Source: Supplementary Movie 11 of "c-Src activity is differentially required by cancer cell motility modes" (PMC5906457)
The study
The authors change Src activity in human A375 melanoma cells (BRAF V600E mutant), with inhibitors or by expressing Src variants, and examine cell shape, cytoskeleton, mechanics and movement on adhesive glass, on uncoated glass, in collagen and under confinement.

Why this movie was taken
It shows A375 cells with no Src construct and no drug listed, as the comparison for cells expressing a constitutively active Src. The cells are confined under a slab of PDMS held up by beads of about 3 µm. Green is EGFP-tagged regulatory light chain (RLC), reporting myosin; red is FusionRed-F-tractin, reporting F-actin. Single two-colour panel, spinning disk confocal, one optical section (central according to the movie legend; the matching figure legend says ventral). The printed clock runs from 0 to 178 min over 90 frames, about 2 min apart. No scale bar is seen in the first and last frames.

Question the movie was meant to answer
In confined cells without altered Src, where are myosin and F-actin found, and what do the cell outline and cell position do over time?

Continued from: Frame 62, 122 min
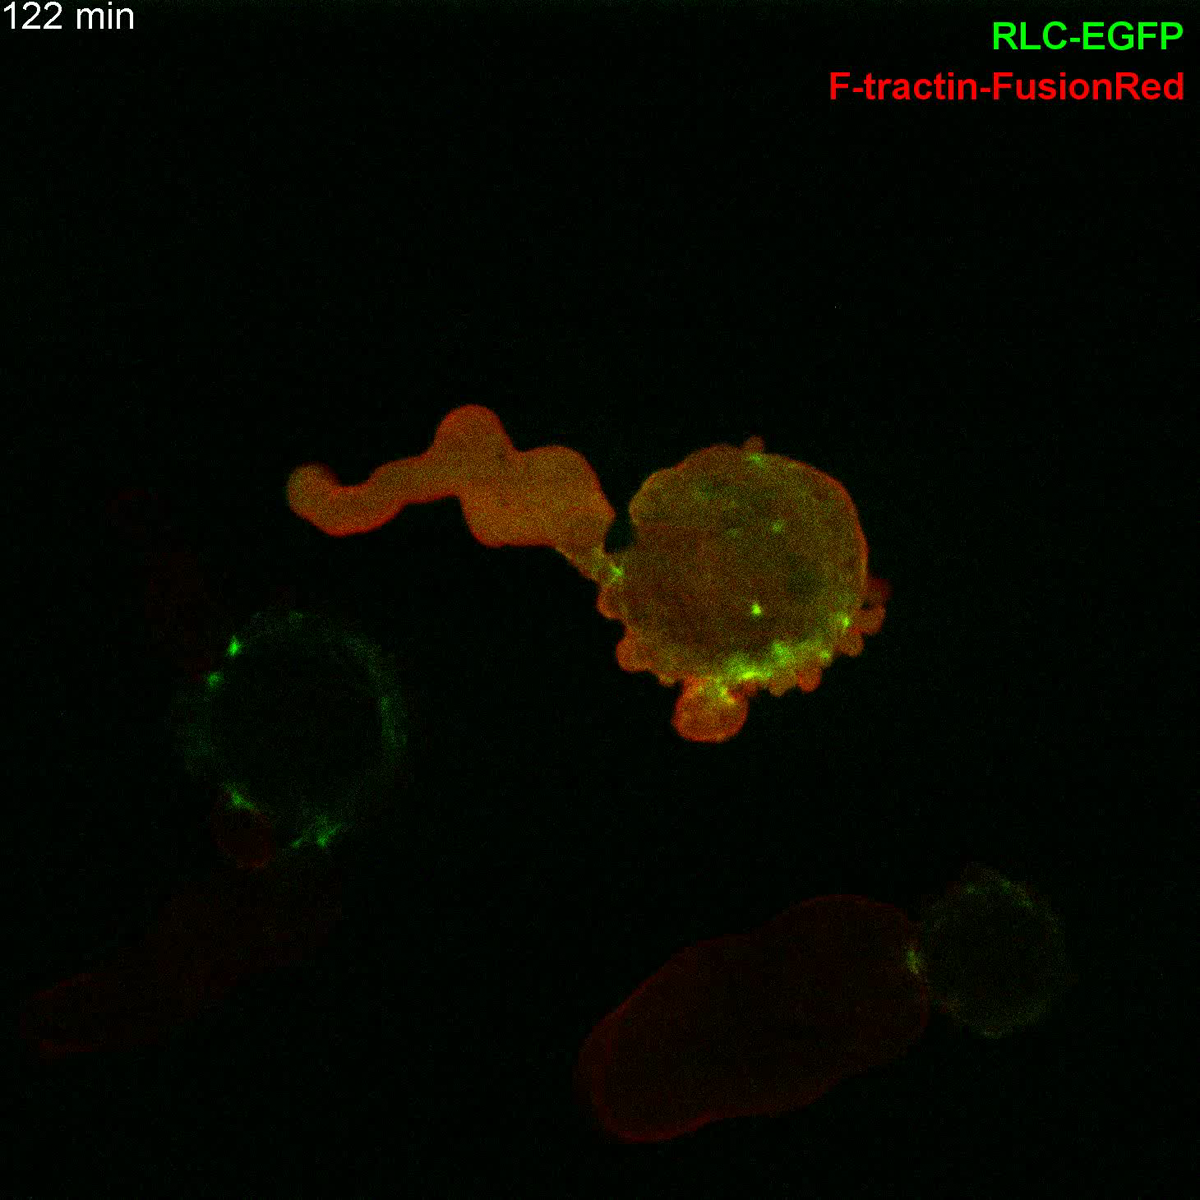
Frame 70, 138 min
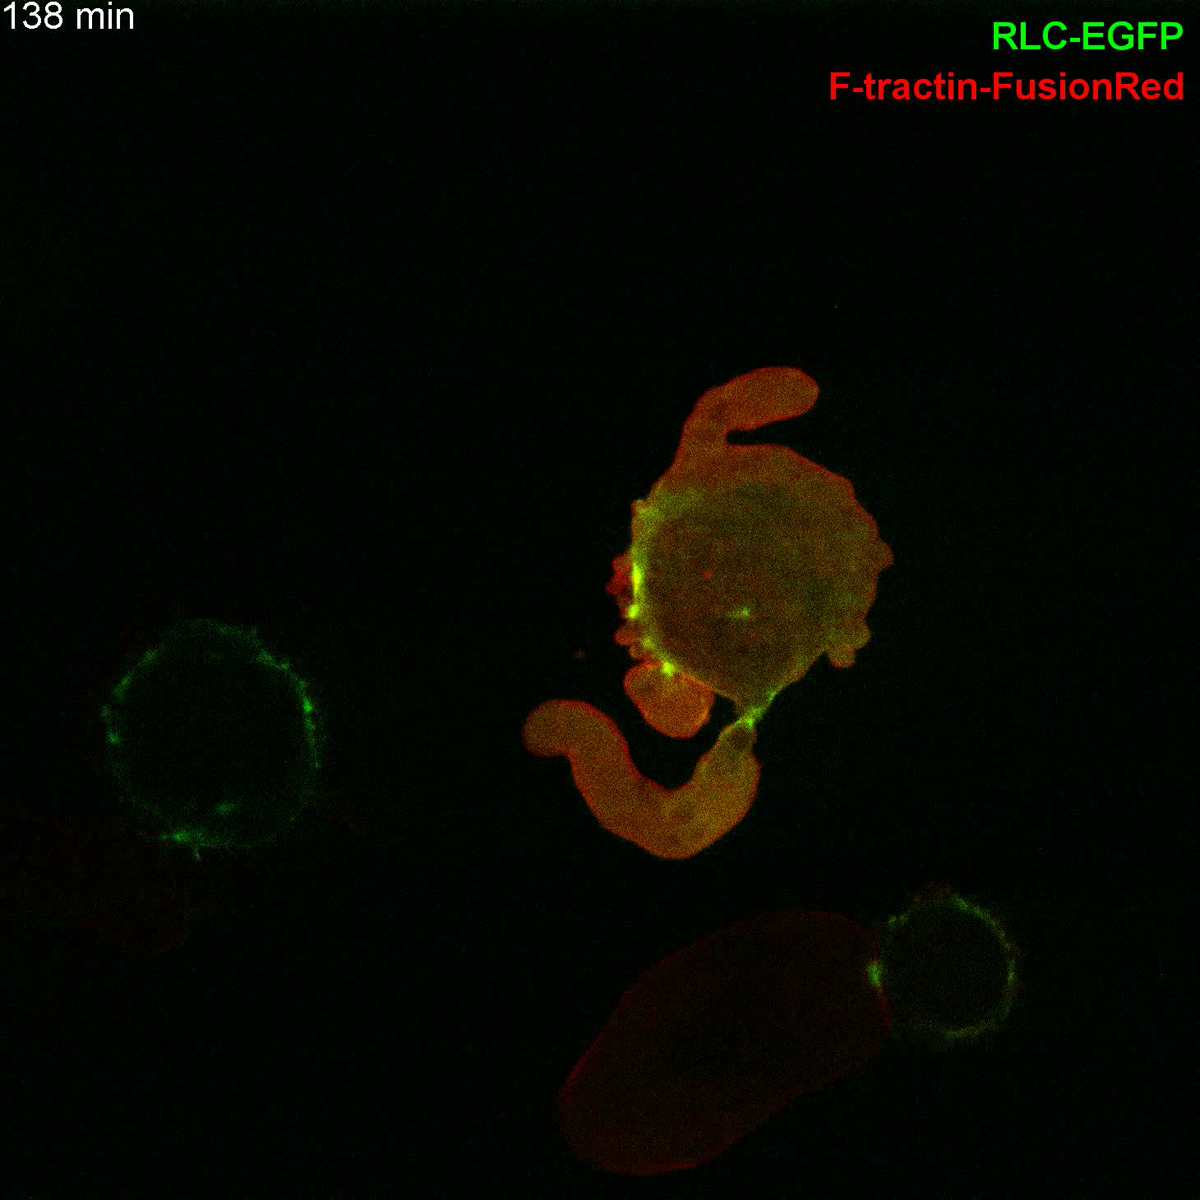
The central cell completes another bleb cycle in place, while both neighbours creep further toward their blebs. Its long bleb folds into a compact mass by 128 min. A curved F-tractin line inside is gone two minutes later, fitting old cortex being dismantled, though overlapping folds are possible. Small blebs crowd the margin by 130 min, before a thin bleb opens at 132 min and others follow. The mass gathers RLC and F-tractin at its base and is largely gone by 136 min. RLC then forms an arc along that flank as the lower arc fades, so myosin enrichment probably shifts to where rebuilt cortex has retracted. By 138 min a long bleb hangs from an RLC-rich neck, probably newly opened.

The left body moves steadily by over a third of its width toward its long, faint underside bleb, which reaches out of the field; RLC gathers at that neck and forms a more complete ring around the body. The edge body shifts by nearly a third, with RLC strengthening opposite its bleb, whose far end also advances. Contraction toward a fixed bleb would not move both ends forward, so slow bleb-led migration is likely in the edge cell.

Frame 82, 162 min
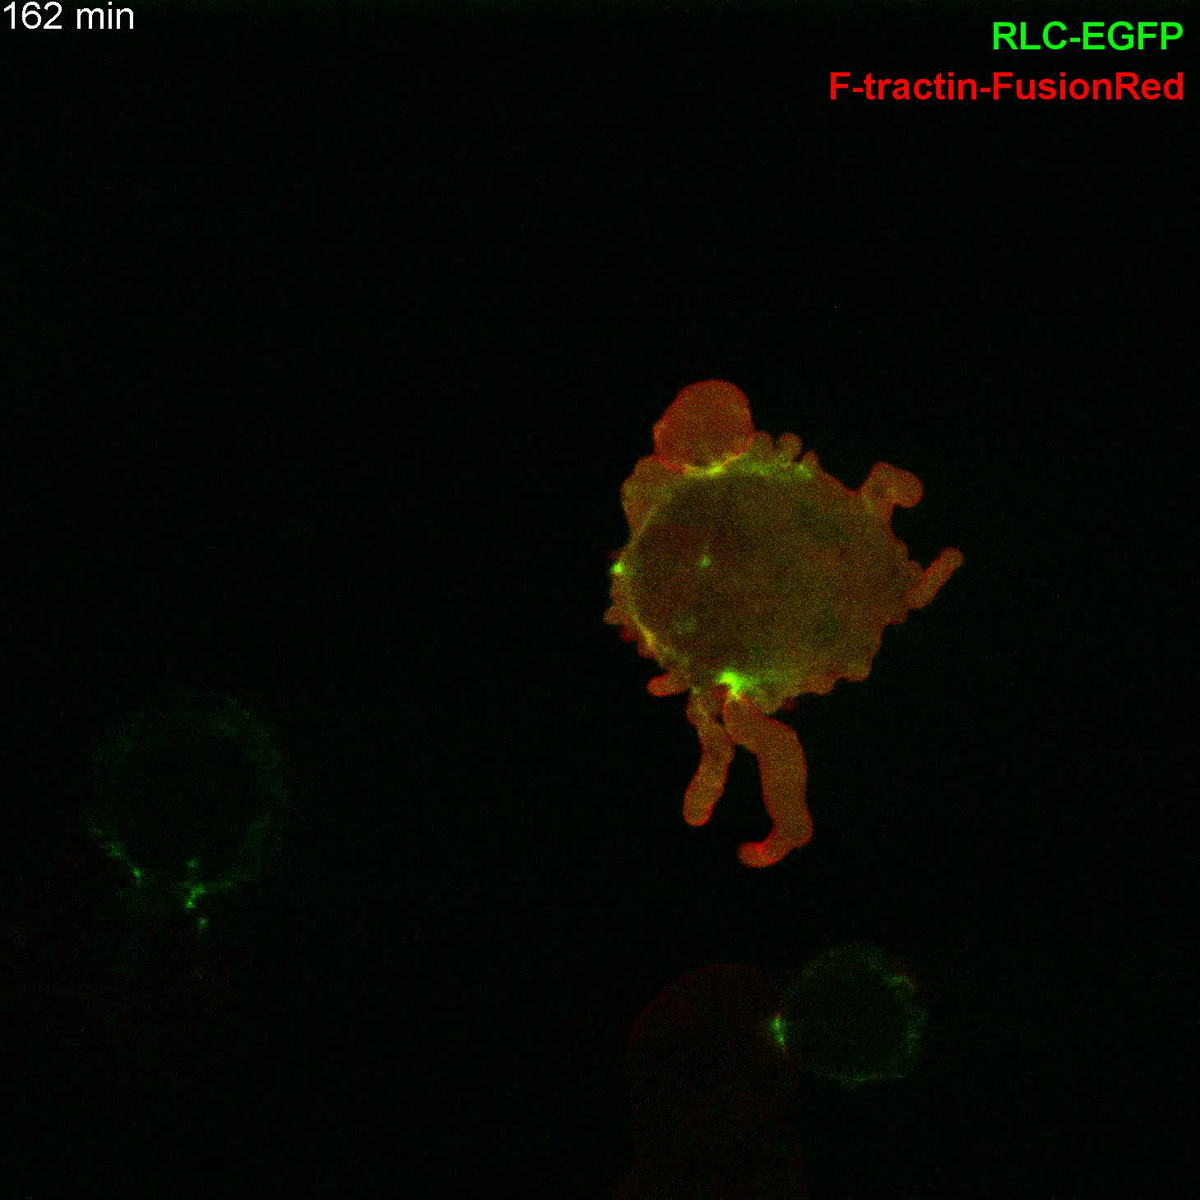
The edge cell keeps travelling: its body creeps steadily toward its large bleb by about three-quarters of its width. The bleb's far end also advances until about 154 min, then swings and leaves the field. This strengthens slow bleb-led migration over contraction alone. RLC stays at the bleb neck and, more weakly, around the rest of the body. In other confined cells, neck myosin is needed for the rearward cortical actin flow that drives movement (PMC8253594); no flow can be resolved here, and rear contraction may contribute.

The central cell instead keeps cycling in place. Blebs on opposite flanks shrink to lobes as a third opens between 146 and 150 min. By 154 min an RLC arc marks the emptied upper flank, yet another bleb opens there by 156 min. The lower lobed mass, crossed by F-tractin strands, collapses to a bright RLC focus by 160 min, and two thin new blebs lie beside it by 162 min. Competing outlets probably prevent a stable polarity.

The left body shifts by roughly a third of its width toward its lower margin, where RLC foci mark the neck of a large, faint bleb. F-tractin fades steadily while RLC does not, so bleaching probably hides such blebs; its absence at 144 min is a recording gap.

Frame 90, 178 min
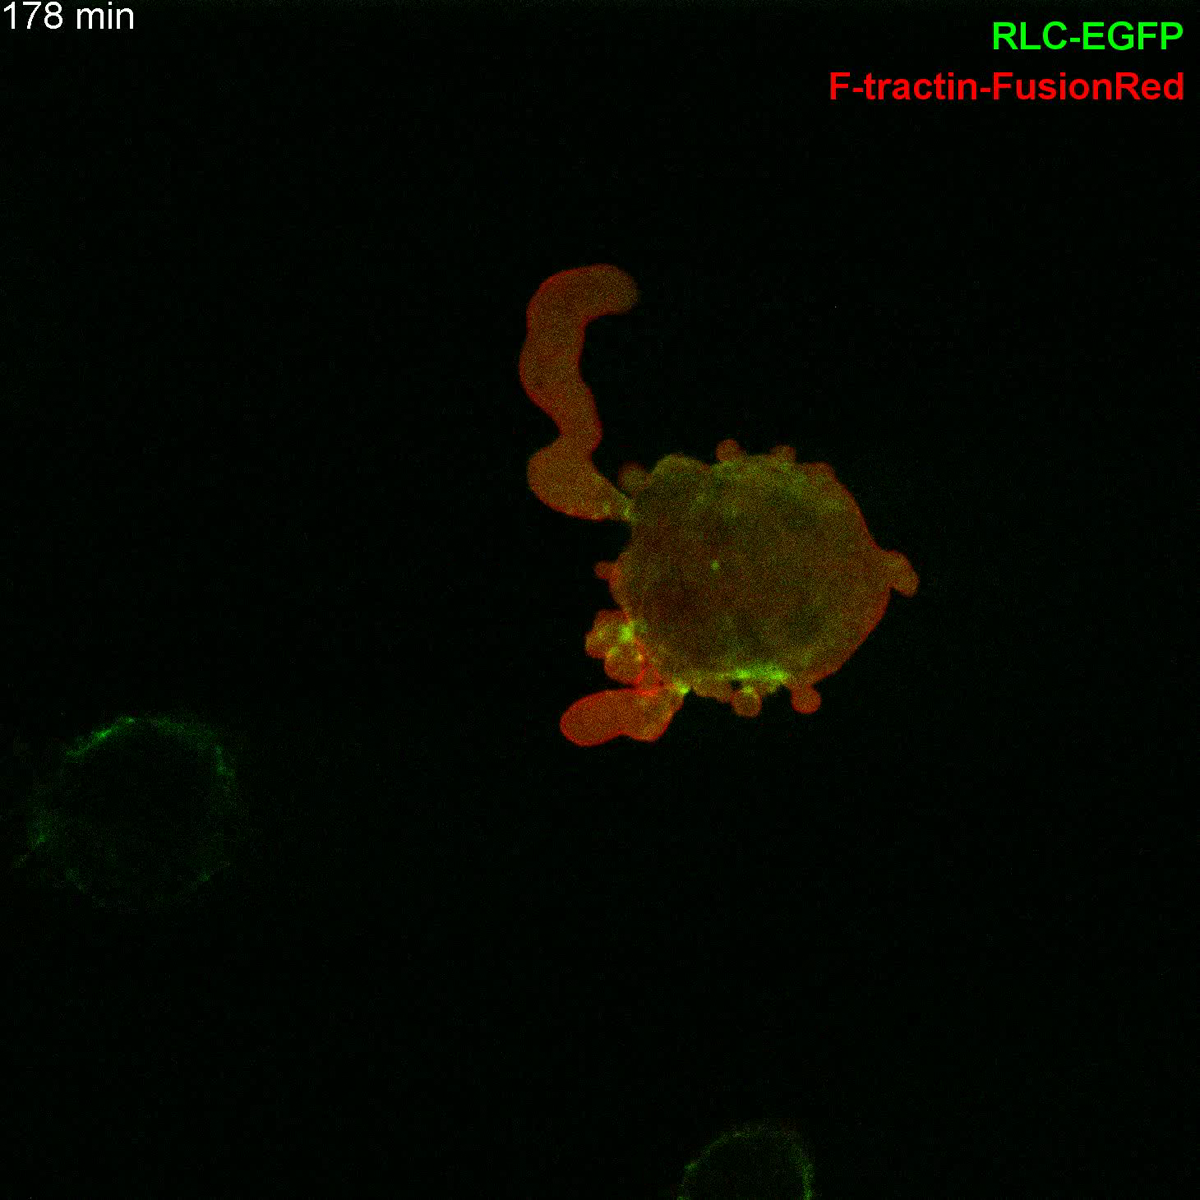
The edge cell speeds up its migration while the central cell keeps reassigning its outlets in place. The edge body covers about one and a half of its widths, mostly after 170 min, when it moves about a width in 8 min. The RLC focus at its neck stays on the leading side as the bleb leaves the field, so that myosin does not bar forward travel. By 178 min RLC lines the trailing margin left in view, consistent with rear contraction, but with the bleb out of sight, advance cannot be separated from late retraction toward it.

The central cell empties its upper round bleb within 2 min, leaving an RLC focus, then opens several blebs mostly on the side facing the left cell. By 176 min one is a crumpled mass with RLC and F-tractin; as it collapses, a neighbouring long bleb thickens, again supporting fluid transfer. Even with its main outlets on one side, the body barely moves.

The left body shifts about a quarter of its width as RLC moves from its lower to its upper margin; RLC also marks a puckered, neck-like site on its outer side, although its faint bleb is no longer visible. At baseline, then, RLC lies at necks and body margins in stationary and travelling cells alike. The cell that travels furthest differs in keeping one bleb far larger than its body.

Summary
These confined A375 cells work as small hydraulic systems. Myosin at the body margin probably pressurises the cytoplasm, which escapes as blebs wherever the cortex is weak. The blebs rebuild an F-actin rim, and many then crumple as RLC and F-tractin gather in them or at their necks, probably refilling blebs elsewhere. The central cell repeated this throughout: a bleb could fill within 2 min (by 32 or 86 min) but often took longer to empty, and its outlets kept changing flank while its body stayed nearly still.

The edge cell left this cycle. Between about 36 and 44 min it drove body cytoplasm into one bleb of roughly four times the body's area, and the body narrowed by about a fifth. This is the leader-bleb form known from confined A375 cells (PMC4522647). Its body then crept after the bleb, by about two widths up to 162 min, and moved faster after 170 min, covering between three and four widths overall. The left cell kept one main bleb from about 22 to 60 min, switched outlets by 72 min, emptied that second bleb by 106 min, then grew a third, faint one that lasted from about 108 min until it was lost from view near 164 min. Its body drifted just over one width, mostly after 86 min and often toward the current bleb. A single large outlet thus accompanied travel, but the left cell's first one brought almost none.

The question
The movie answers this partly. RLC lies mainly in foci and arcs at the body margin and bleb necks (22, 44 and 110 min), entering some blebs as they collapse. F-tractin outlines most blebs, is fainter at new tips and brighter in crumpling lobes. Outlines change continually by blebbing, or settle into one leader bleb. Positions vary between cells: the central body has almost no net displacement between 0 and 178 min, the left one drifts, and the edge one travels. The near-stationary central cell argues against stage drift. Another control cell of this study, carrying EGFP and F-tractin, makes the same switch from shifting blebs to one huge bleb behind a shrunken body, then travels several widths within half an hour, so the edge cell's switch is not unique. Three cells, unequal reporter brightness, bleaching of F-tractin (with one gap at 144 min), one optical section and blebs leaving the field limit generalisation. Any Src effect needs the comparison movie.

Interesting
1. Small blebs seem to crowd the central cell's margin when large blebs shrink (42, 84, 106 and 130 min), and may report internal pressure. I am unsure: across the whole movie their number falls only weakly with large-bleb area and not with bleb length, and local RLC probably contributes. Measuring pressure, or puncturing one large bleb by laser and counting small ones, would test this.

2. RLC concentrates at necks while large blebs persist, and rims hold little, as in other confined A375 cells, where the neck also slows diffusion of soluble protein between bleb and body (PMC4522647). Whether myosin makes the neck a valve here is a guess, because necks also widen and neck RLC does not force collapse. Neck myosin may instead sustain rearward cortical flow, as in other confined cells (PMC8253594). Local optogenetic RhoA activation or inhibition, with tracer particles and cortical-flow imaging, would separate these.

3. F-tractin lines with dim caps recur at bleb tips (22 and 66 min), suggesting that membrane advances stepwise off old cortex. I am fairly sure of this for growth, but its link to the edge cell's travel is weak. Faster imaging with a membrane marker, plus traction and cortical-flow measurements in travelling and stationary cells, would test both.

